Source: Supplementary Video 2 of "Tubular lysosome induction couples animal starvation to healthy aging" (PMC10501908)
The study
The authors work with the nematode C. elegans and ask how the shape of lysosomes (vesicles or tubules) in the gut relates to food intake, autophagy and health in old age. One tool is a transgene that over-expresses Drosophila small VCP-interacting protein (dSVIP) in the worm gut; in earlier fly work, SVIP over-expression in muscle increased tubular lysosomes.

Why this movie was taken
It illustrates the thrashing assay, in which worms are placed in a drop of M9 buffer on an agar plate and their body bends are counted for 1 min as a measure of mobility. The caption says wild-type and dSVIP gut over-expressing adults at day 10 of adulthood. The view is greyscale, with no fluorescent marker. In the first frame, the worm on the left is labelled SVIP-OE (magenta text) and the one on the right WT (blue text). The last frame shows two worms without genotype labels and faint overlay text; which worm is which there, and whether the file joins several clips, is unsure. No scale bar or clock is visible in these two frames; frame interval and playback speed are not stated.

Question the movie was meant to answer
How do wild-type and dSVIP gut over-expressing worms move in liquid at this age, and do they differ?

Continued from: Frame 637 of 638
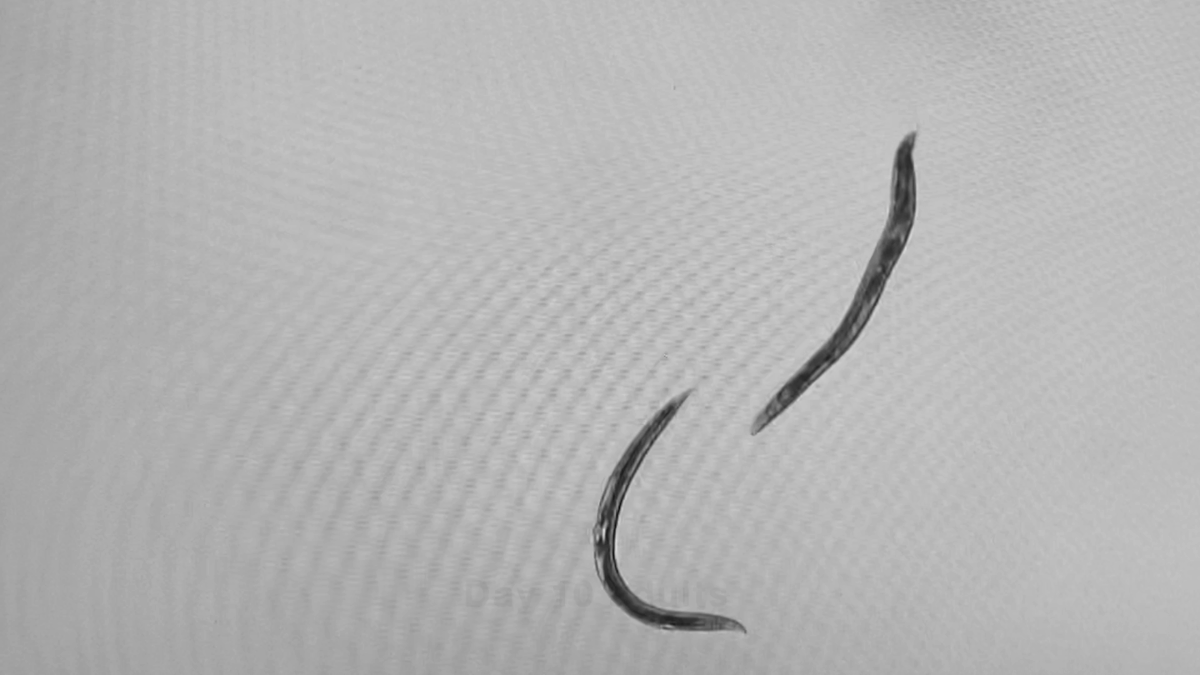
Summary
Swimming in *C. elegans* depends on motor neurons that excite body-wall muscle on one side while inhibiting the other, with bends passing from head to tail. The gut, where dSVIP is raised, can influence this only indirectly.

After a frozen title image, the SVIP-OE worm alternates sides throughout the recording. Its head leads each stroke. Full cycles take about 22 frames in the first bout (87–111), about 46–60 frames between 111 and 269, about 23 just after a roll near 283, 75–80 between 315 and 470 (including a ventral ring near 445), about 48 to 518, and 19–34 from then to 628. Dorsal half-strokes stay within about 12–24 frames, while ventral ones range from about 7 to 62, so most of the slowing is ventral.

The wild-type worm makes a few slow bends early on and twice probably rolls about its long axis (around 149–159 and 223–229). If the rolls are read correctly, its deep mid-body bends all lie on one anatomical side. From about frame 235 it keeps mid-body curved to that side, tightening and loosening this bend until it releases it around 591–625, and then bends gently toward it again. Its muscles can bend the body deeply, so slow or failed switching, rather than failed contraction, probably limits it. Real times are unknown because the frame interval is not stated.

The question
Partly answered. The two worms differ clearly: SVIP-OE swims with repeated, full-body reversals, whereas wild type moves slowly and rarely reverses mid-body. From frame 87 on, SVIP-OE mid-body curvature changes side about 26 times. In wild type it makes only two lasting side changes: one into a shallow bend near 129, and one near 224 that coincides with a roll. Frames 235–591 show SVIP-OE cycling while wild type keeps mid-body concave on one side. Both animals share one field, so playback speed cannot create this difference. Genotype follows from the opening labels and continuous tracking. In the companion day 7 movie both animals alternate, SVIP-OE more often, so the wild-type stall seen here is not present throughout at the earlier age, although a long hold occurs there too. However, one animal per genotype, without a visible one-minute count, cannot establish a population effect or show that gut lysosomes cause it.

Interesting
1. The SVIP-OE cycle varies about fourfold, and nearly all of the variation is in how long the ventral bend lasts. Ventral drive may be released late in some states and promptly in others, rather than at a fixed curvature threshold. I am fairly sure of the asymmetry, less of the cause. Curvature tracking in many worms, with calcium imaging of dorsal and ventral motor neurons, could test it.

2. The wild-type head makes small counter-bends (around 397 and 573) that do not become mid-body reversals. Its head tip is met by the SVIP-OE worm's near 409 without a clear response. Ageing may weaken propagation, or the worm may be in a quiescent bout. The failure is clear, the mechanism uncertain. A calibrated touch could show whether swimming resumes; optogenetic excitation of motor neurons or muscle could locate the block.

3. The SVIP-OE worm is about 15% slimmer than wild type in outline and about 7% longer; the day 7 SVIP-OE worm is also slimmer. Altered feeding, fat storage or egg retention could explain this and change swimming mechanics. I am unsure, because individual size also matters. Body width, pharyngeal pumping, lipid staining and egg counts in siblings would test it.

